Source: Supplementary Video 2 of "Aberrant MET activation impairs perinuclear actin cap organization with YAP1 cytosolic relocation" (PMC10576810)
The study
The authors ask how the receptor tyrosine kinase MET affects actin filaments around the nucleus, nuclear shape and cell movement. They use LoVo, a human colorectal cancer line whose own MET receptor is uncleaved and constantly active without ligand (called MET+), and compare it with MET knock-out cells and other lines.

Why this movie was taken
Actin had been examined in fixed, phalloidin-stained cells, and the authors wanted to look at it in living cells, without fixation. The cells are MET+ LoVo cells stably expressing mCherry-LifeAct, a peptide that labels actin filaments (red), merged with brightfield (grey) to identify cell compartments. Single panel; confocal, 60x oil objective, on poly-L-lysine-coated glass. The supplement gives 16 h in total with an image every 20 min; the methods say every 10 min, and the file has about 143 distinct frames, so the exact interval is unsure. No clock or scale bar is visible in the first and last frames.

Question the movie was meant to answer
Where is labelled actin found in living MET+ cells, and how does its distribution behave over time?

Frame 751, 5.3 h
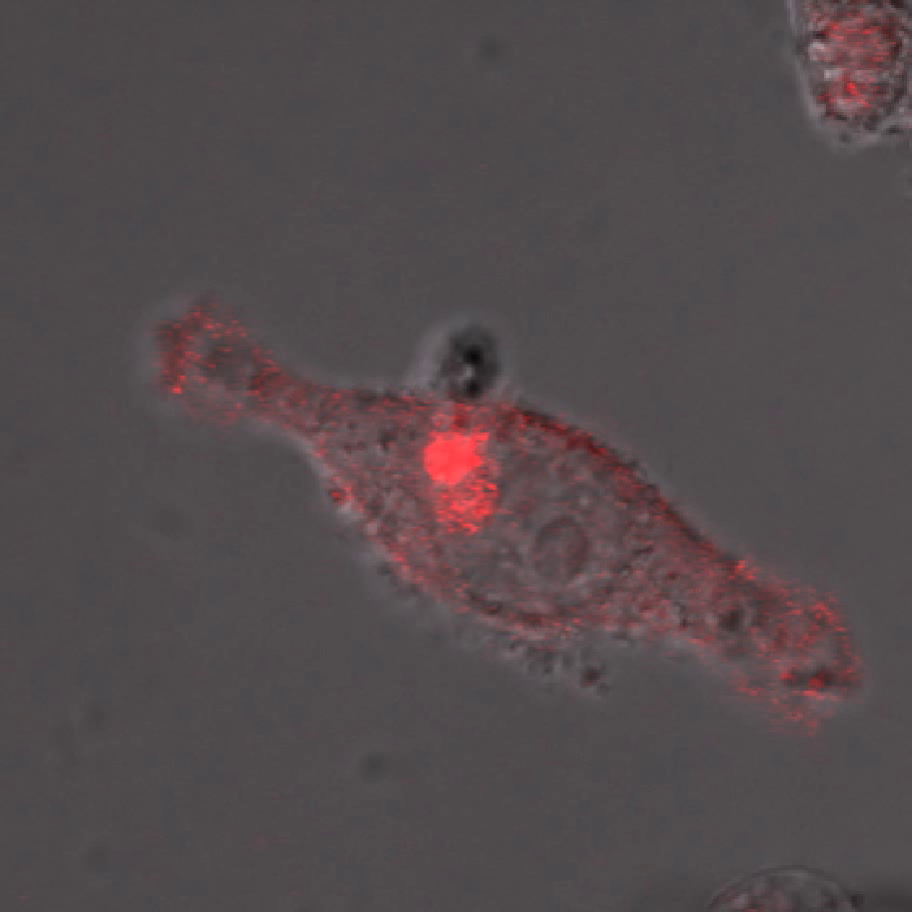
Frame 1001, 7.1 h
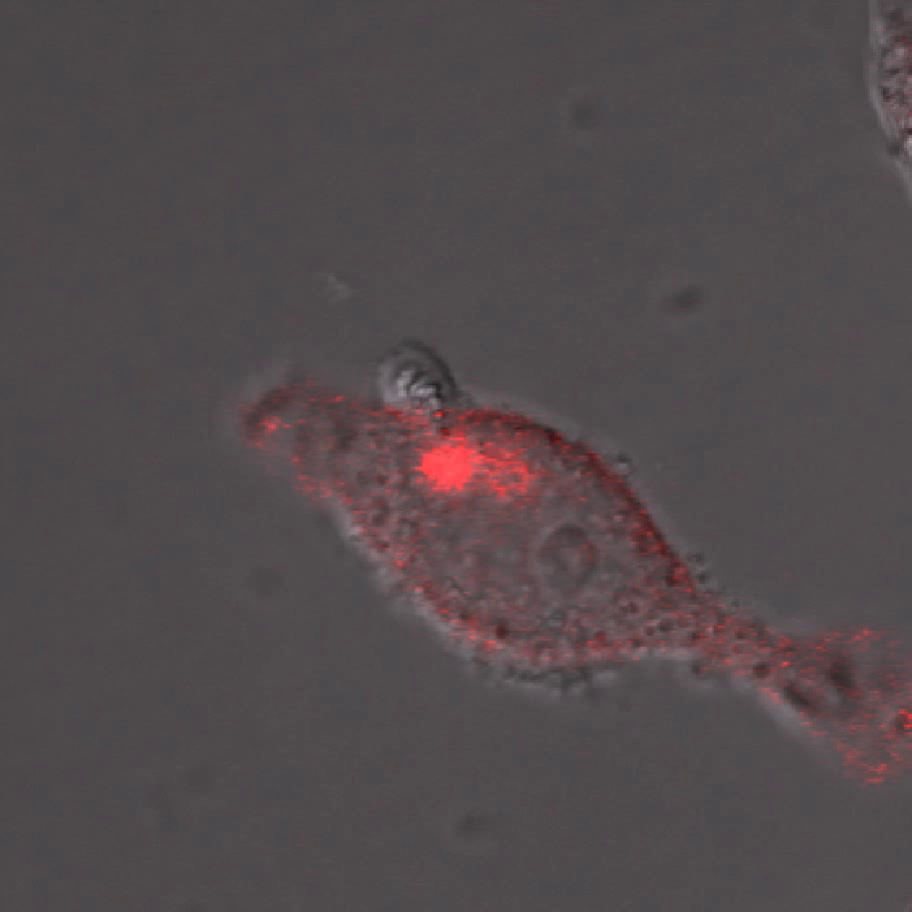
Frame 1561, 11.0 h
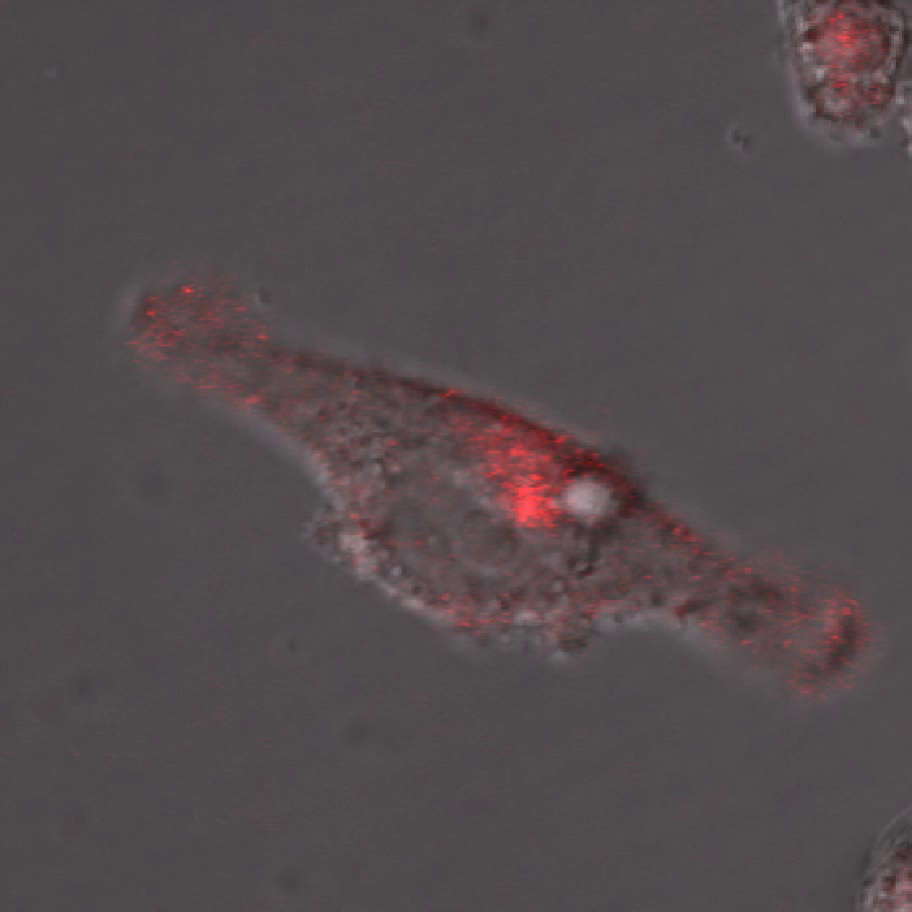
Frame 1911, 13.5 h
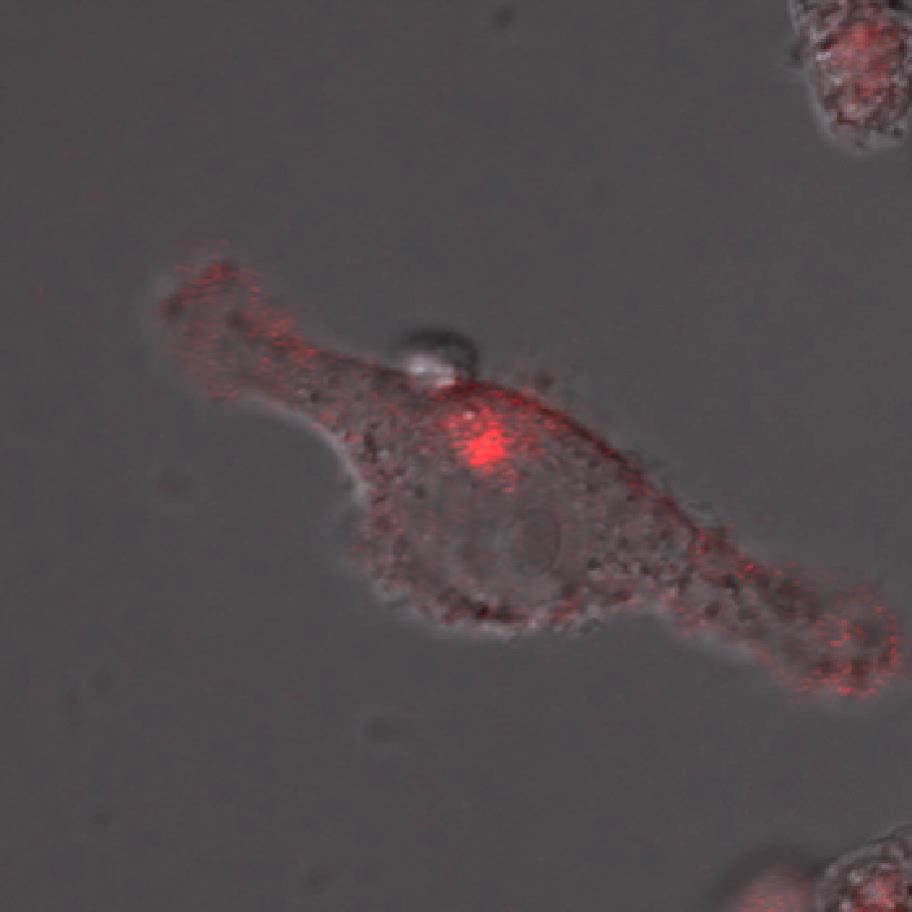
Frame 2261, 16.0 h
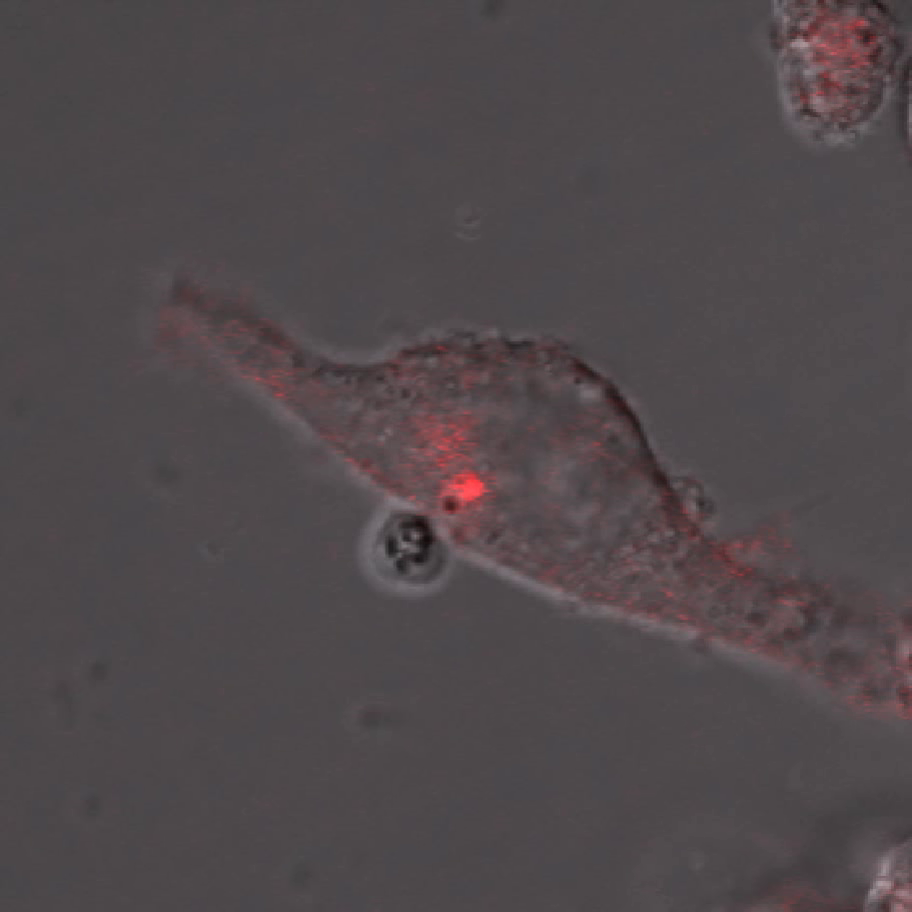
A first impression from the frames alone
The round body's defocus may show which face it crosses: repeated same-direction turns from about 8 to 13.5 h, then a reversal. The notes conclude that rocking and continued rotation cannot be separated. The body's brightfield contrast may separate them. Seen: when the body overlies the cell it is bright-centred (2.7, 9.1, 11.0, 13.3, 15.1 and 15.5 h). At other margin positions it is in focus or dark-centred. From about 8 to 13.5 h the order repeats: dark at the upper margin (9.6, 11.9 to 12.3 h), dark or in focus at the lower margin (8.2 to 8.7, 10.1 to 10.5, 12.8 h), then bright over the cell on the way up or at the upper side (9.1, 11.0, 13.3 h). Bright passages are therefore about 2 h apart. At 15.1 to 16.0 h, and probably at 2.7 to 3.2 h, the body goes down through the bright state instead. Established: brightfield contrast of a small object usually inverts across focus. Inference: if bright means above focus, the body rises over the dorsal face and descends beneath the cell, so the turns are full and in one direction, flanked by turns of the opposite sense. Passage beneath would require the middle of the cell to be lifted off the glass, slung between its pads, and repeated turns would shear or twist the arms. Focus drift and lensing by the cell are serious confounds, and the body was never caught dark at mid-cell.

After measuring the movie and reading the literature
Tethered knob swings across one cancer cell
In one cancer cell a small round knob and the actin clump beside the nucleus swing together from side to side 13 times in 15 hours; four of the crossings (three one way, one the other) seem to pass over the top, nine were not caught, and whether the cell's middle makes full turns cannot be told.

No z-stack exists, so the test that would decide this, the height of the body, cannot be run. Two substitutes did not help: nucleolus contrast does not follow body contrast (rho 0.06), and the nucleolus does not step against the body (rho -0.09; 5 of 9 crossings opposite).

What is seen, in one cell: a granular round body hangs by a neck beside the bright LifeAct mass of a cell stretched between two pads. Over 15 h (46 images, 20 min apart) the body changes sides 13 times, about 2.3 h per full cycle. Body and mass move together (r = 0.89, steps 0.89, shift null at most 0.43).

The first reader asked whether defocus shows which face the body crosses. The main contrast claim holds: 6 of 6 clear over-cell images are bright (+37 against -9 at the margins). Margin contrast partly follows focus: bright with pads sharp, dark with pads blurred (rho 0.53). That suggests bright means above focus, but also means a dark margin view does not show a low position. Over-cell views are bright with blurred pads, so focus drift alone does not explain them. Lensing by the cell still might.

The one-way claim is not established. Dorsal-looking transit was caught in 4 of 13 crossings: 3 of 6 upward and 1 of 7 downward (p = 0.27). In the reader's window it is 3 of 3 against 0 of 3 (p = 0.10, window chosen afterwards), and a run of three in one direction arises in 26% of random placements. The last downward crossing (k42-45) uses the same face. The '2.7 h' case is an excursion, not a crossing. The body is never dark at mid-cell; k27-28, dark at both edges, is the only hint of a low passage and matches ordinary margin views.

A back-and-forth swing over the dorsal face is the simpler reading (about 50%); complete turns about 20%. Whether the nucleus turns too is open: its slow position is opposite to the body (rho -0.52, but -0.23 without detrending), its steps are not. Cause and identity of the body are untested.

The paper says the patches are 'continuously rotating around the nucleus' and prints this cell with the body visible, unlabelled and unmeasured. Figs 2-4 add no path. Long-axis rolling is known in keratocytes with 3D proof. No other opened movie gives an independent case. What is left as new is a measured swing in one cell.

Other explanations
1. Complete one-way turns from about k23 to k40, then reversal (about 20%). For: 3 of 3 upward crossings in the window look dorsal, 0 of 3 downward do; k27-28 are dark at the upper then lower edge as a low passage might look. Against: 0 images dark at mid-cell; bias p = 0.10 (post hoc) to 0.27; later downward passage over the same face; k27-28 contrast (-25, -19) lies within ordinary margin values; nucleolus steps do not support a rigid turn.
2. Body and mass slide round a nucleus that does not turn with them (about 15%; differs from the first only in what the nucleus does). For: step test null; the paper's own wording, 'rotating around the nucleus'. Against: slow nucleolus shift opposite to the body.
3. Lensing by the cell makes anything on or under it bright, so face cannot be read (about 12%). Cannot be excluded without a z-stack, and would void all face assignments.
4. Focus drift alone (about 3%). For: explains much of the margin contrast. Against: over-cell images are bright with blurred pads.

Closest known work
PMC10576810 (source, passages and figures opened): same cell, rotation of the patch stated qualitatively; no body, axis, period or direction.
Nearest outside: PMC6050267 (opened at passages): stress fibres roll like a wheel in migrating fish keratocytes, shown by sequential 3D imaging. Same: spindle-shaped cell body, long-axis turning. Differs: moving fish cell, true height data.
PMC12582641 (opened at passages): review; nucleus, surface beads and stress fibres rotate with the keratocyte body; particles near the substrate go backwards, those on top forwards. That marker test is missing here.
PMC4522647 and PMC6639393 (title and abstract only): leader blebs; midbody remnants. Relevant only to what the body might be.
Left as new: the coupled side-to-side swing of body and mass with a cycle of about 2.3 h in one cell, and dorsal-looking passage in both directions.

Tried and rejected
Automatic pad masks failed on blurred later images; pads were hand-marked. Nucleolus contrast as height marker: no correlation. Nucleolus steps: rho -0.09, 5 of 9 crossings opposite. Detrending choice changes the nucleolus correlation from -0.23 (none) to -0.59 (degree 8). Actin mass size as height marker: confounded by the bright body. Inward position did not separate k27-28 from margin images. k13 has a darker background and was rescaled for sharpness and segmentation only. Rotation searches returned little beyond keratocytes.

